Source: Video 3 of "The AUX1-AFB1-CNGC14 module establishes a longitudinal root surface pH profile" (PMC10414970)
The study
The authors image pH at the surface of growing Arabidopsis thaliana root tips with the pH-sensitive dye Fluorescein-5-(and-6)-Sulfonic Acid (FS), and test the role of auxin transport and signalling components and of proton pumps in the pH pattern along the root.

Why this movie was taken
It compares surface pH over time in vertically growing roots of wild type and three mutants. Four panels, left to right, labelled: Col-0 (wild type), aux1 (auxin influx carrier mutant), afb1 (auxin co-receptor mutant), cngc14 (calcium channel mutant). Separate movies were assembled side by side with the same lookup table. Root tips point down. FS is in the agar medium and does not enter the root; its 488/405 nm excitation ratio rises with pH. The colour key is not stated; green is probably higher ratio (more alkaline) and magenta lower. Colour on the root body itself should not be read as pH. Printed clock 00:00 to 05:00 mm:ss; the methods give one image every 5 s. No scale bar.

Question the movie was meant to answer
How is pH distributed along the root surface in each genotype, and does it change over time?

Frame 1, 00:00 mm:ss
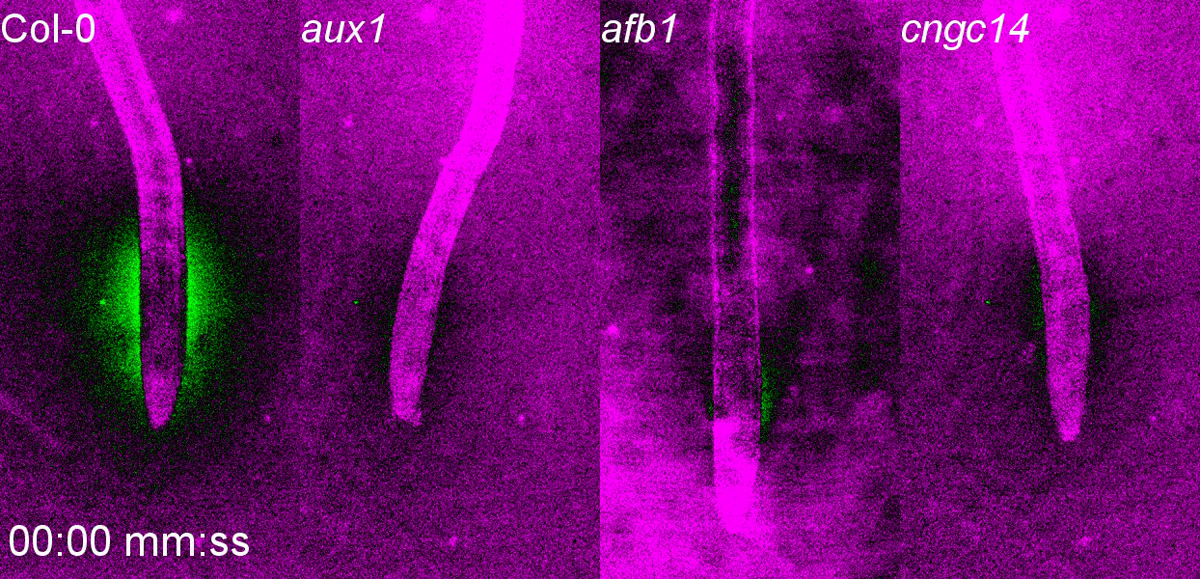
The root tip sets the pH of its surroundings by balancing proton export against proton uptake, and in this wild-type root uptake appears to dominate just behind the tip. From the apex shootward lie the root cap, the dividing meristem, the transition zone and the elongation zone. In other work, plasma-membrane H+-ATPases export protons and acidify the walls of elongating cells, while AUX1 brings auxin in together with protons. AFB1 mediates rapid, non-transcriptional auxin responses, including membrane depolarization and proton influx, and CNGC14 carries the associated calcium entry. Removing each component tests whether this pathway builds the surface pH pattern.

FS reports a high ratio, probably alkaline, along both flanks of Col-0, strongest beside the likely late meristem and transition zone and weaker around the cap and farther shootward. The signal fades over about a root width into the agar, as expected if the root surface is a proton sink whose effect spreads by diffusion. The aux1 root has almost no such domain, and cngc14 keeps only a faint rim. The afb1 root shows a small, mainly one-sided patch, but its uneven background makes that comparison less secure. One frame shows the pattern, not its stability or the fluxes behind it.

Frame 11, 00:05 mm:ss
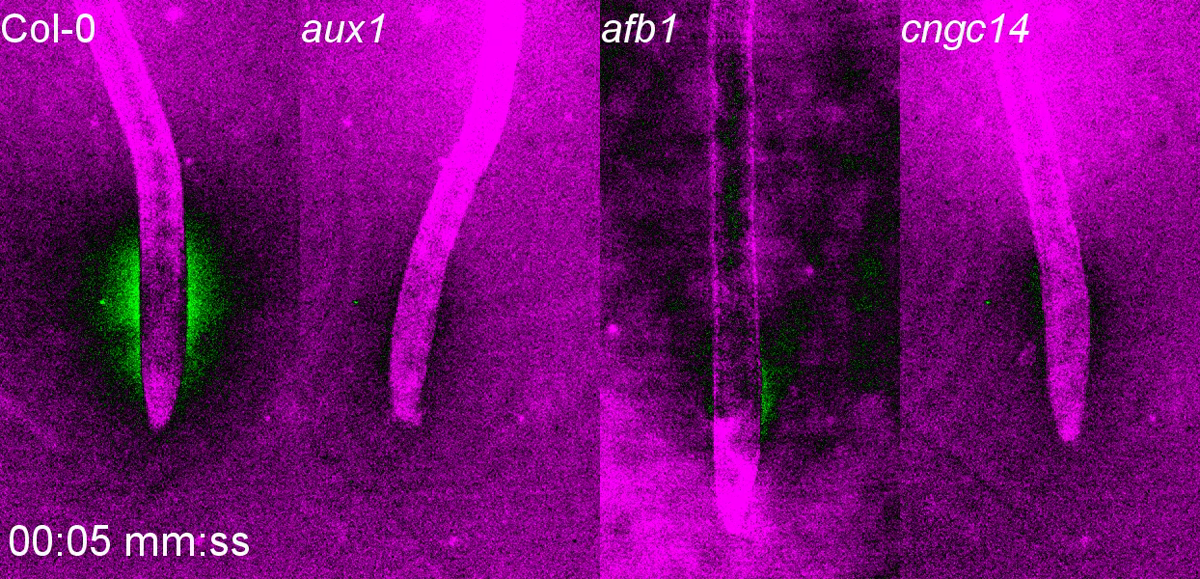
The wild-type root holds its surface pH pattern over these five seconds: FS still reports the alkaline domain on both flanks of the late meristem and transition zone. Its outer edge looks slightly weaker, but one interval cannot separate a drop in proton uptake from frame-to-frame variation. The aux1 root still lacks a clear domain, and cngc14 keeps only its faint rim, so the differences between genotypes persist.

In afb1, the FS ratio rises beside the root and also in patches of agar several root widths away. Buffered protons would probably need tens of seconds or more to diffuse that far, so a sudden change in root transport is an unlikely cause; uneven or fluctuating dye signal is more likely. The slightly larger patch near the afb1 tip therefore cannot be taken as increased proton influx. It does stay on the same flank, so some local alkalinity probably remains without AFB1.

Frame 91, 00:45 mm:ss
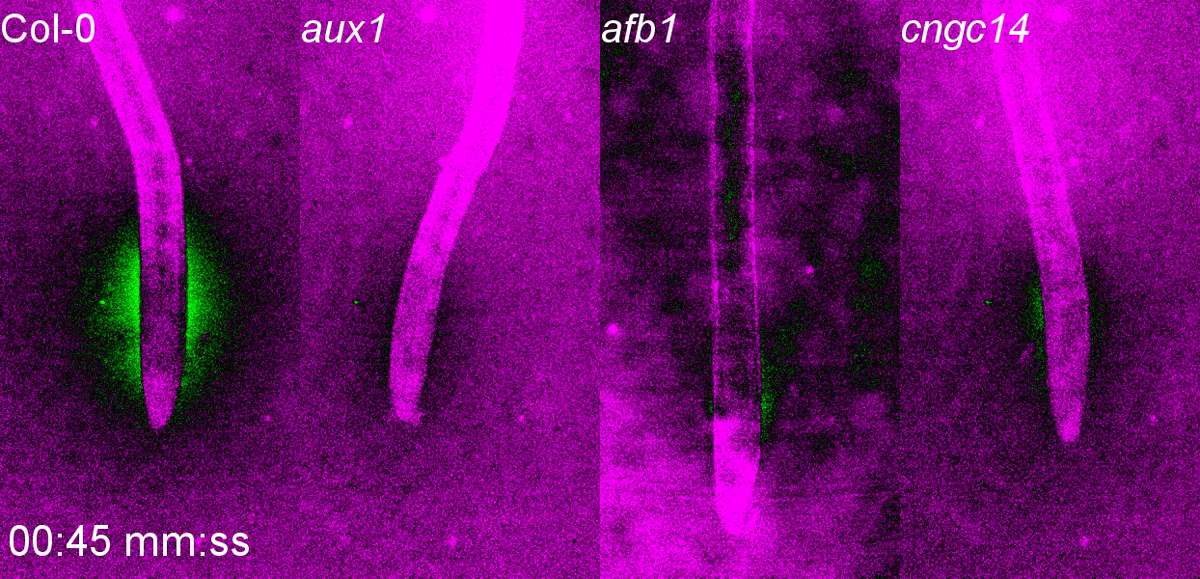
The *cngc14* root gains a little surface alkalinity along one flank, beside the likely transition zone, but less than its brightening suggests. Most of the rise in FS ratio by 00:45 is shared with distant agar and the dye-free root interior, so it is signal fluctuation. What remains is a gain of roughly a tenth in contrast with agar at the same level, on one flank only, built up from about 00:30. That could be a slight shift toward net proton uptake or weaker H+-ATPase export, with AUX1-coupled entry as one possible route, but it is close to the frame-to-frame variation. The rim stays far weaker than the wild-type domain.

Col-0 keeps its two-sided domain in place with little net change, so proton fluxes and diffusion are probably near steady state, and the slight weakening noted earlier was likely variation. The *aux1* root still builds no clear domain. In *afb1*, the one-sided strip loses about a sixth of its contrast with agar at the same level, mostly between 00:15 and 00:35. The shared swings do not account for this, so residual proton uptake may have eased slightly, although the uneven background keeps this tentative.

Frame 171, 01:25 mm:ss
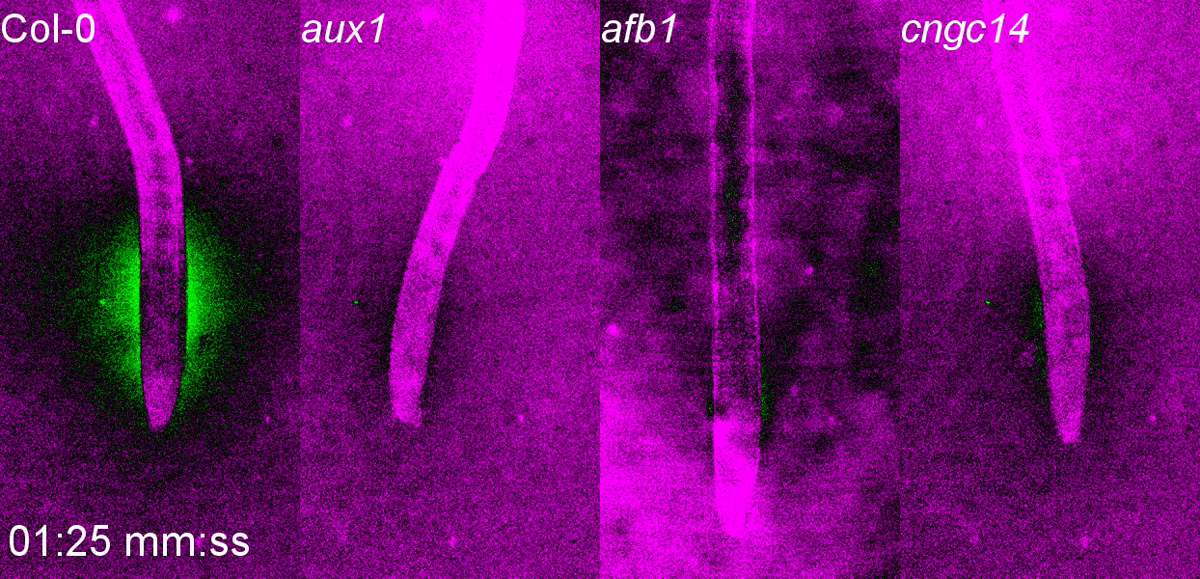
The wild-type root keeps drawing protons from the agar beside its late meristem and transition zone, so the alkaline domain stays on both flanks and strongest at the root surface. Its outer fringe reaches slightly farther at 01:25, but distant agar and the dye-free root interior rise too, so a lasting rise in net proton uptake is not established. Beneath that shared swing, one flank has lost about a tenth of its contrast with distant agar since 00:45 while the other has gained a little, so the two sides may be drifting apart slightly. The tip barely advances over these 40 s, too little to test whether the domain travels with its developmental zone as the root grows.

The *cngc14* root loses alkalinity on both flanks. Contrast with agar at the same level holds until about 00:55-01:00, then drops by roughly a fifth within about half a minute. The change is local, so net proton uptake probably eased a little, leaving a thin rim on the same flank. The *aux1* root still forms no clear domain. In *afb1*, the one-sided patch shrinks along with distant agar, so reduced proton uptake cannot be inferred.

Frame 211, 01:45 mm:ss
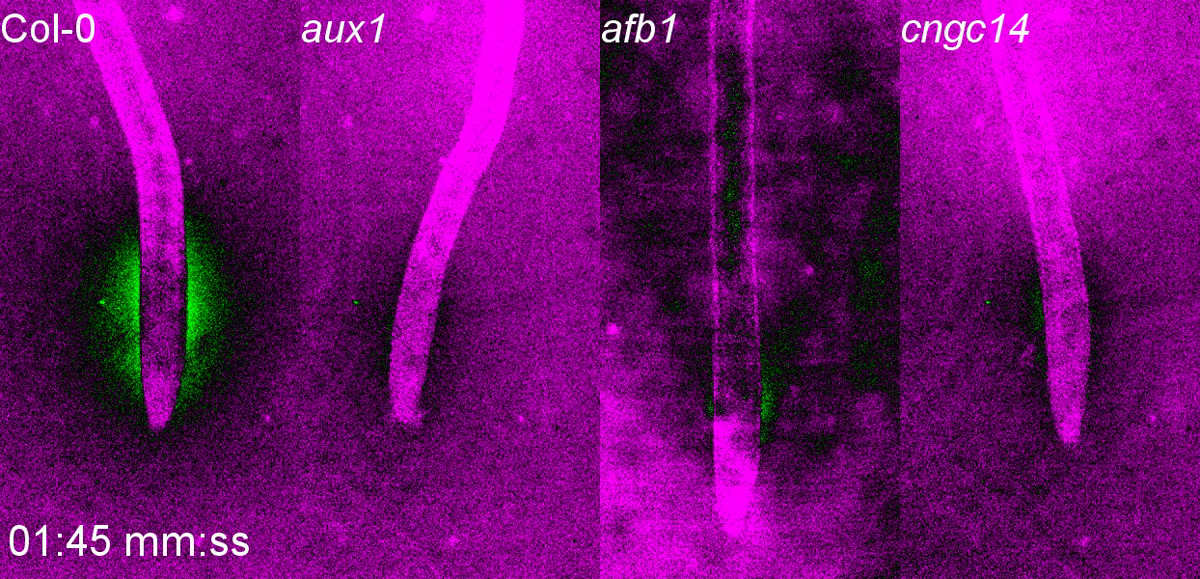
The *afb1* root probably still takes up protons beside its meristem, but the apparent strengthening here cannot be credited to the root. FS reports a larger alkaline patch on the same flank by 01:45, with a faint spot on the opposite flank. The ratio also climbs over the same 20 s in distant agar and in the interior of the older root, which the dye does not enter. A shift shared by all these places points to changing illumination, focus or background signal. The patch's fixed position beside the root is better evidence for residual alkalinization than its changing strength.

The wild-type root keeps its two-sided domain at the same developmental zone. The outer fringe draws back slightly, so its earlier reach was not a lasting gain in net proton uptake. The *aux1* root still forms no clear domain, and *cngc14* only a flickering thin rim, leaving the contrast with wild type intact.

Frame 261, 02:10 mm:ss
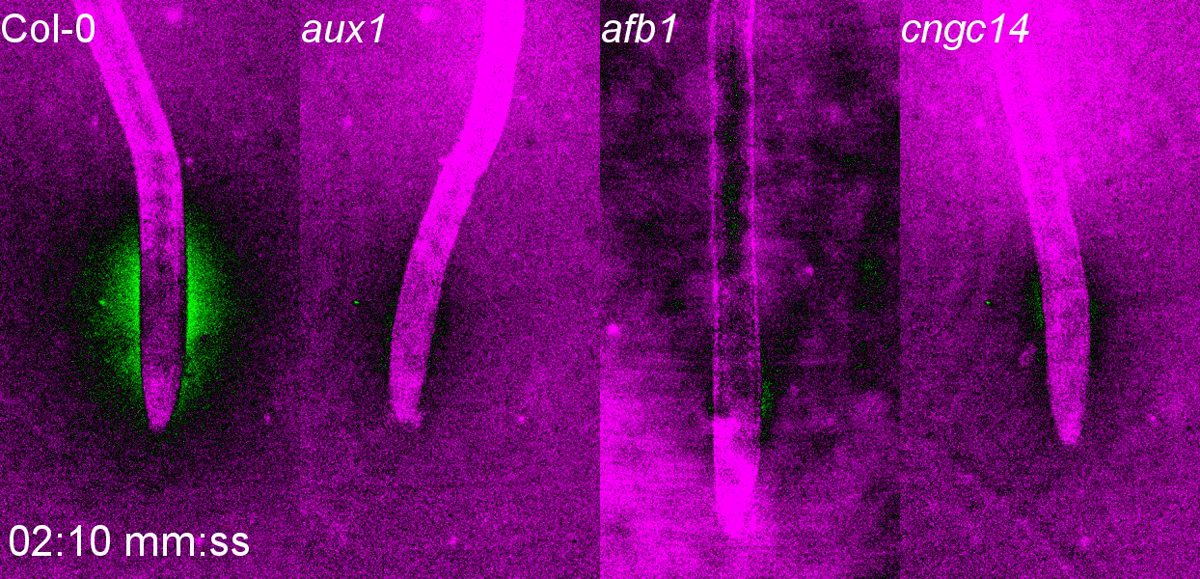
The wild-type root keeps net proton uptake near steady state: its alkaline domain stays on both flanks of the late meristem and transition zone. The domain's outer edge widens by 01:55-02:00, contracts at 02:05 and widens again by 02:10. Distant agar shifts in step, as does the root interior, where there is no dye, so this pulsing is probably measurement fluctuation rather than oscillating proton transport.

The *cngc14* root begins to alkalinize both flanks of the likely transition zone more strongly. The rim looks only slightly brighter by 02:10 because the whole panel darkens, yet its contrast with agar at the same level has grown by about a third on each side since 01:45. Distant agar and the root interior fall while the rim rises, so a shared signal change cannot explain it, and net proton uptake has probably increased. It is still far short of wild type. The *aux1* root forms no comparable domain. A narrow band of probably intermediate ratio beside it hints at slight residual alkalinity, so proton uptake may be strongly reduced rather than absent.

In *afb1*, the patch shrinks as the ratio also falls in distant agar and the root interior, supporting the earlier view that its strengthening was not a root response.

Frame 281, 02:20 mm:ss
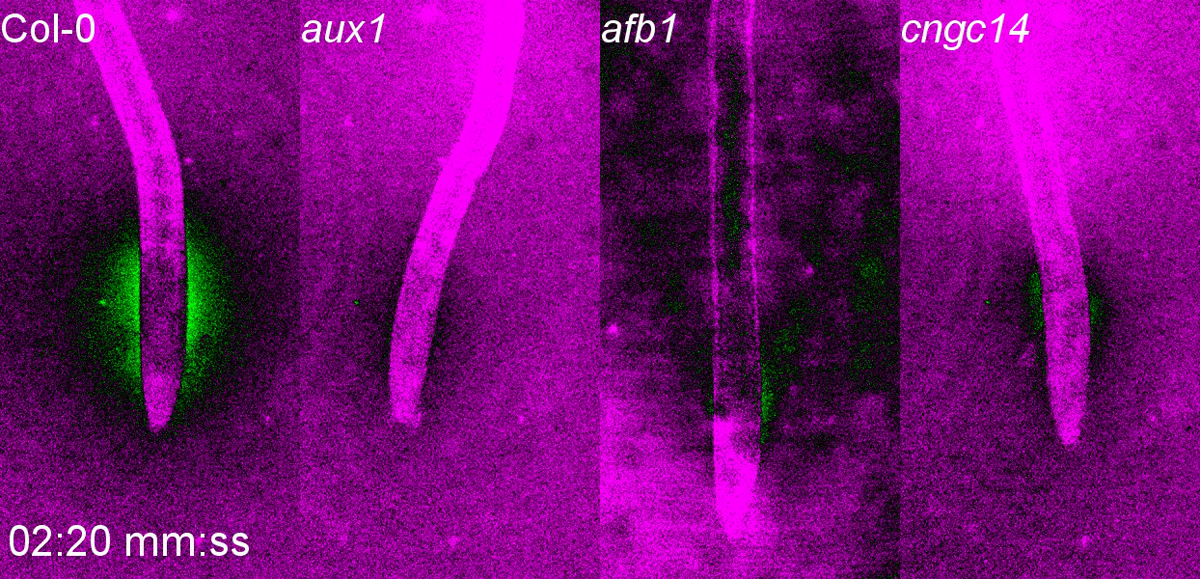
The *cngc14* root alkalinizes both flanks of its likely transition zone further. The FS rim brightens on both sides at 02:15. It looks dimmer by 02:20 only because the ratio falls across the panel, including the root interior; against agar at the same level the contrast keeps rising, by about a fifth to a quarter on each flank over these 10 s. The gain is steepest at the root surface and shrinks over less than a root width, as expected if a surface proton sink had strengthened. CNGC14 is absent, so this needs another route for proton entry, possibly AUX1 symport, or a fall in H+-ATPase export. In root hairs, auxin-triggered proton influx was lost in *cngc14* (PMC5862985), so an ordinary fast auxin response is not the obvious explanation.

The *afb1* root gives no firm sign that its proton uptake has risen. Its strip looks stronger at 02:15 and by 02:20 reaches shootward and out into the agar, but distant agar rises and contrast beside the root does not. A real extension would have to outlast these swings. Wild type keeps its far stronger domain, with only a small retreat of its fringe, and *aux1* still builds none.

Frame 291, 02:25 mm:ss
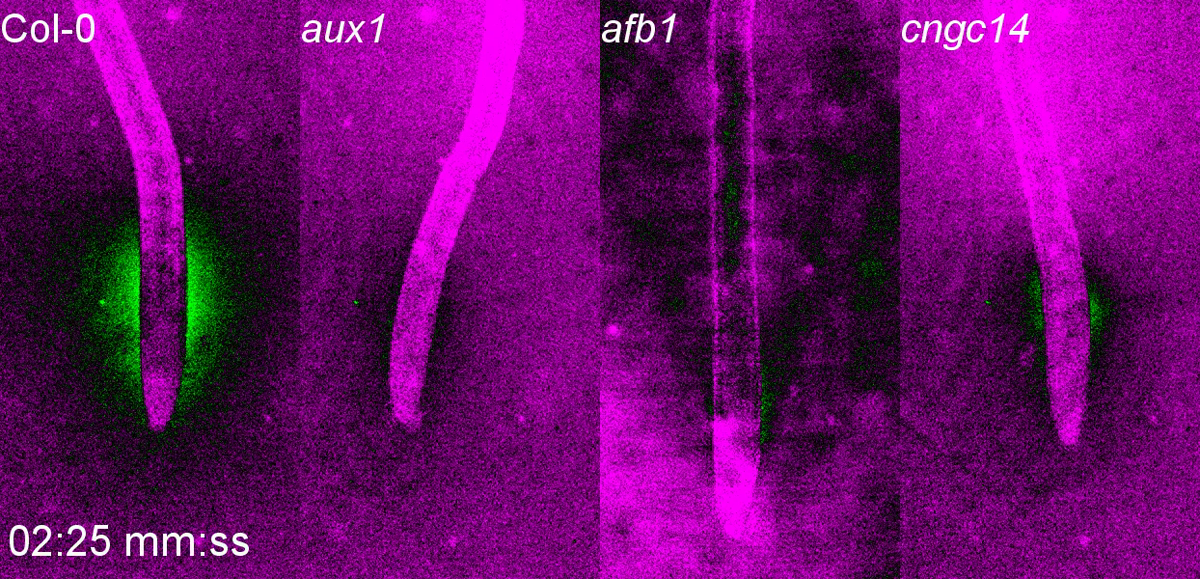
The *cngc14* root now alkalinizes one flank strongly enough to see plainly. FS reports a bright patch beside the likely transition zone on the flank opposite the one that carried the early rim, its contrast with agar at the same level roughly twice that at 01:45. The other flank has stopped rising. The patch is brightest against the root and now raises the ratio about half a root width out, as expected when protons are removed at the surface and the effect diffuses outward. Net proton uptake has therefore probably become both stronger and uneven, perhaps through a difference in auxin supply or H+-ATPase activity between the sides.

The *afb1* root keeps only a weak alkaline strip against one meristem flank. The shootward and outward extension of its FS signal seen at 02:20 is largely gone five seconds later. That extension therefore fails the persistence test set earlier and gives no evidence of a local rise in proton uptake. The strip touching the root survives this dip, which is better support for a little residual alkalinization without AFB1, though the uneven background still limits confidence. Wild type holds its broad domain in place while the diffuse fringe widens slightly, probably the same pulsing as before around a near-steady proton flux. The *aux1* root still builds no clear domain.

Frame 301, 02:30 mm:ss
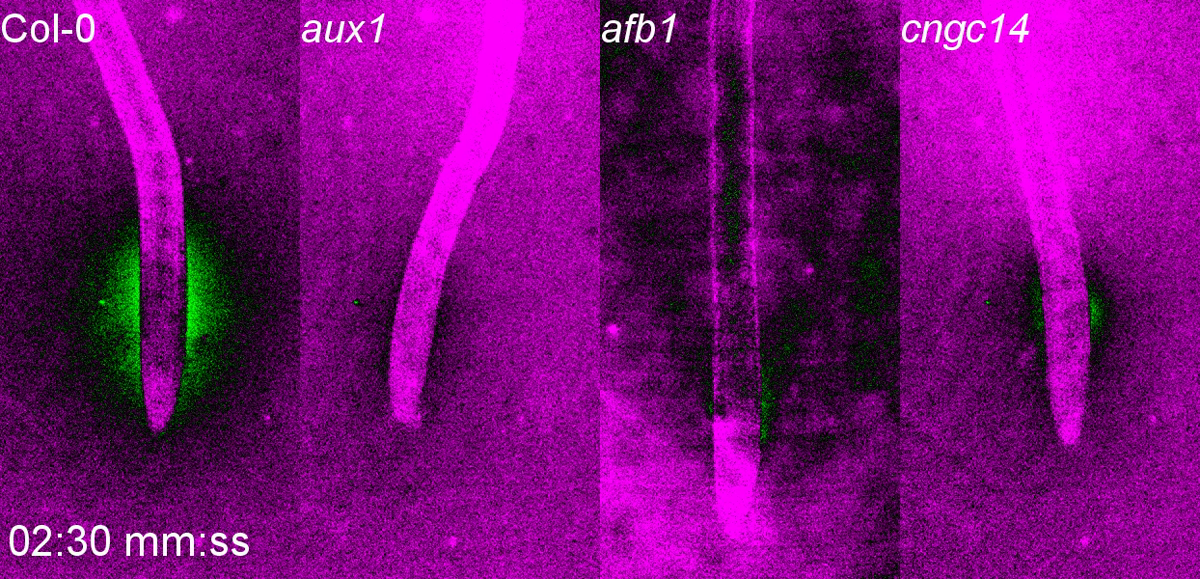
The *cngc14* root holds the strong alkaline patch on one flank of the likely transition zone. The ratio falls across the whole panel in this 5 s step, yet the patch keeps nearly all its brightness, so its contrast with the surrounding agar still grows, while the opposite rim fades slightly. The rise in net proton uptake is therefore probably confined to that side by now.

The wild-type root shows no lasting change in proton balance over these five seconds: both flanks stay alkaline, and the slight retreat of the diffuse fringe is within its usual pulsing. The *afb1* root keeps the thin alkaline strip against its meristem flank. A faint spot on the opposite flank, at a similar distance from the tip, resembles the one seen at 01:45. Its recurrence hints that weak alkalinization may occur on both sides without AFB1, but patches in distant agar also shift slightly, so this remains tentative. The *aux1* root still builds no clear domain.

The signals in *afb1* and *cngc14* lie roughly three root widths behind the tip, close to the centre of the wild-type domain. These mutants therefore probably retain the position of net proton uptake while losing much of its usual strength.

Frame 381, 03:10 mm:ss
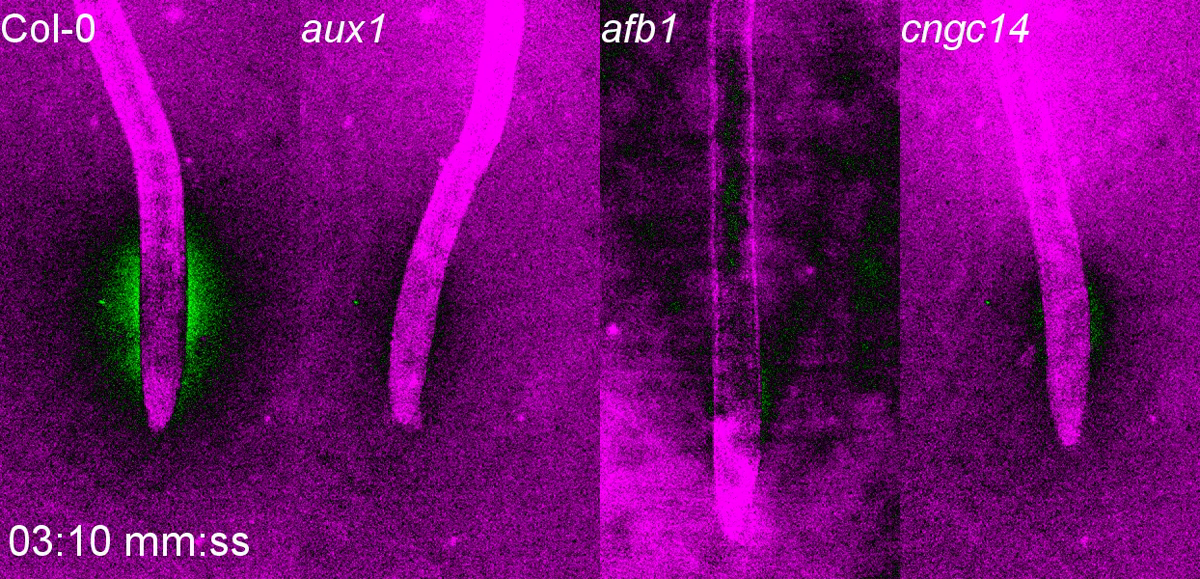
The *cngc14* root sustains, then slowly loses, a burst of alkalinization on one flank of its transition zone. Contrast with agar at the same level peaks at about 02:35-02:40, roughly double its value a minute earlier, and is still well above it at 03:10. The surface signal declines first, while the raised ratio half a root width out lasts longer and the patch becomes broader and softer. That order fits a surface proton sink that strengthened for tens of seconds and then eased as the change diffused into the agar. The opposite flank falls steadily through the same period, back to its low level of 01:45. Distant agar shows no matching course, so these changes probably reflect net proton flux at the root, which can swing strongly without CNGC14 and on one side at a time.

Wild type keeps its broader, two-sided domain in place, with both flanks losing only a few percent of their contrast. In *afb1*, the thin strip persists on one flank, but the opposite spot is not clear at 03:10, so two-sided alkalinization remains unproven. The *aux1* root keeps only the narrow intermediate band noted before, slightly stronger on one flank in this interval, consistent with AUX1 being needed for most of the domain.

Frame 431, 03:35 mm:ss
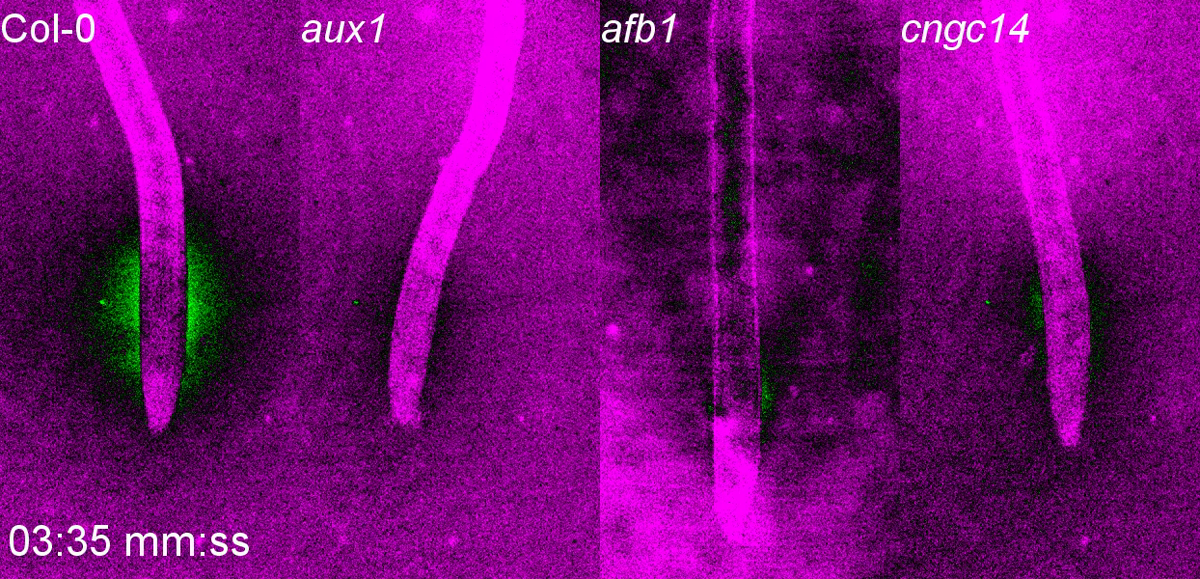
The *cngc14* root evens out: its burst of alkalinization on one flank fades while the opposite rim recovers. FS reports the rim mainly on one side at 03:10-03:15, faintly on both at 03:20, on both more clearly at 03:25, and slightly brighter on the opposite side by 03:35. Against agar at the same level, the flank of the burst loses nearly a third of its contrast while the other gains about a quarter. Shared fluctuation cannot do this, and the distant agar on the two sides diverges far too little for drifting illumination to explain it. Net proton uptake has therefore probably fallen on one side and risen a little on the other, returning the root to a weak, two-sided state.

In *afb1*, the strip stays against the same flank and gains some contrast as distant agar fades. That partial independence from the background strengthens the case for residual local alkalinization without AFB1. The wild-type domain keeps its position, though both flanks have slipped slightly further relative to distant agar, and *aux1* still builds none.

